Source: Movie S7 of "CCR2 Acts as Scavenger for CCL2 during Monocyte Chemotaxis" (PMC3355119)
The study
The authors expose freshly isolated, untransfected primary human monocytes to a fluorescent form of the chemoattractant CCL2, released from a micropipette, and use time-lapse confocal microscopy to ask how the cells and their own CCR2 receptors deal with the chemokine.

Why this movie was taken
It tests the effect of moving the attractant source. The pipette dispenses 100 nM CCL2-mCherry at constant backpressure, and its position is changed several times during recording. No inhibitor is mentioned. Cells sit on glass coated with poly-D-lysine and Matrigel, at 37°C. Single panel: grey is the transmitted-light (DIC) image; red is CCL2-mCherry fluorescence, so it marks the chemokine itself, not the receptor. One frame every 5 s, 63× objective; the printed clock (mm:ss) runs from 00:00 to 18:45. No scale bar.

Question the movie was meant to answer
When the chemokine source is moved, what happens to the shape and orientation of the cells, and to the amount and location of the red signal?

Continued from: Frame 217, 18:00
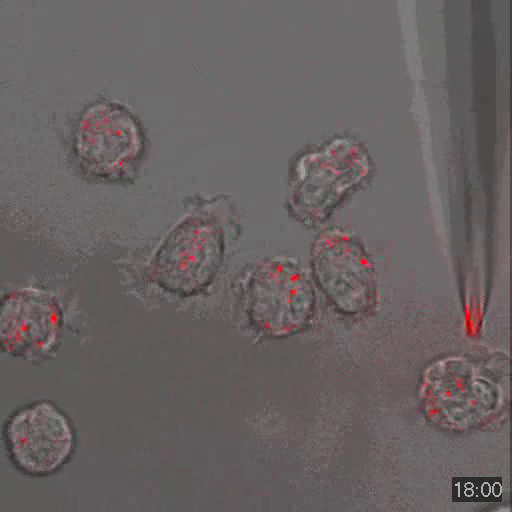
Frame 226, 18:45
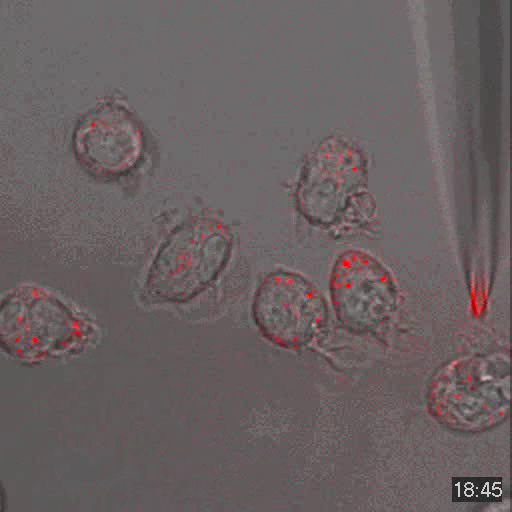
The former trio realigns toward the right-hand source, in sequence, once the retracted tip lets the plume recover. CCL2-mCherry haze stays about three times its blocked level from 18:05, and the pair's lower cell leads within seconds, with ruffles on its source-facing side from 18:10 that spread into a ribbed veil by 18:20. The central cell, rounded at 18:00, sprouts short spikes and sends out a long, curved process by 18:30. The upper cell raises a folded front by 18:30. These cells had therefore lost a usable cue rather than the ability to respond. All three fronts point obliquely down and right, toward the haze below the tip, so the cells may be reading the plume rather than the pipette itself.

In the lower cell, clusters now fill the rear, as expected for endosomes swept behind the front. The central cell still carries spots at its front's base, so polarity again leads sorting. The far-left monocyte also grows a source-facing knob, but with label at its base.

The left cell withdraws most of its upper front without a clear replacement, and the upper-left cell becomes smooth and rounded, probably from weak guidance. The nearest monocyte keeps its place by the tip with a smooth rear. The frontless round cell slides out of view, consistent with weak adhesion.

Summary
Monocytes read CCL2 through CCR2. In other leukocytes, biased receptor signalling drives actin assembly at the front and myosin contraction at the rear, and occupied receptors can be endocytosed with their ligand. At 00:00 the cells are round and hold almost no CCL2-mCherry. Within 5 s of the pipette appearing (00:30) one binds chemokine, first on its source-facing rim, then all round; by 02:25 label is in spots, and by 04:50 two cells have polarised and crawl. Each source move then brings a similar sequence: old axes persist for seconds (07:05, 11:55), then fronts turn over tens of seconds. The left cell makes a U-turn by 08:55, the upper right pair and central cell swing round by 12:40, and that trio reverses by 14:45. Cells far from the tip often round up (09:15) but polarise again when it returns (10:55). From about 16:45 one monocyte covers the right-hand tip and the chemokine haze fades; others lose alignment until the tip retracts at 18:00, the haze returns at once, and the trio realigns toward it by 18:45.

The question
The movie answers the shape and orientation part clearly. After a move, nearby attached monocytes redirect ruffles and processes toward the source or its plume within about 0.5–1.5 min, then elongate and crawl (07:05–08:55, 11:55–12:40, 13:45–14:45, 15:50–16:30). Distant cells lag, round up or misalign.

It answers the chemokine part partly. Cell-associated CCL2-mCherry rises from nearly none to a bright rim and puncta within about 2 min. In the central cell, bright label then follows the source: it about halves while the source is away (06:50–09:00), doubles when it returns (10:55), and falls again while the plume is blocked (to 18:00). Focus changes add uncertainty. Puncta often end up behind the new front (13:25, 17:05, 18:45), with exceptions, and cannot be proven internal. CCR2 itself is unseen. In the study's other movies, cells given a CCR2 antagonist gain no puncta. Pertussis-toxin-treated cells gain puncta yet stay in place, so uptake does not need the Gi signalling that steers migration. When the pipette is removed, cells round up and puncta fade over about 10 min.

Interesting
1. Polarity often turns before captured CCL2 relocates (07:30–09:10, 12:40–13:25, 16:10–17:05). Endosomes may be carried rearward by actin flow or microtubules rather than setting direction. I am fairly confident of the order, but not the mechanism. Imaging F-actin, Rab5 and Rab7 in three dimensions, with nocodazole or blebbistatin, would test it.

2. Monocytes seem to turn in two ways: steering an existing front (left cell, 07:25–08:55) or raising one at the old rear (central cell, 13:55–14:20). Earlier work found the second typical of monocytes and U-turns typical of neutrophils (PMC2855346); in neutrophil-like cells, a strong myosin-rich rear resists new fronts (PMC8595366). Gradient steepness or rear strength could decide. I am moderately confident, since a rapid sweep beneath the body is possible. Fast three-dimensional F-actin and myosin imaging with calibrated gradients would separate them.

3. A monocyte that reaches the tip appears to switch off the cue for its neighbours: the haze falls to about 40% while it sits there and recovers within 5 s of tip retraction. The instant recovery favours blocked or deflected outflow over uptake. I am confident of the fading, less of its cause. Co-releasing an inert dye would test this: a block dims both, uptake only CCL2.

4. One round cell carries a CCL2-mCherry rim from about 11:10 to 13:25, with no front and few puncta; a later frontless round cell also holds label. Binding without firm adhesion may not polarise a cell. I have low confidence from so few cells, possibly not monocytes. Identity markers, CCR2 blockade and varied adhesion would test this.

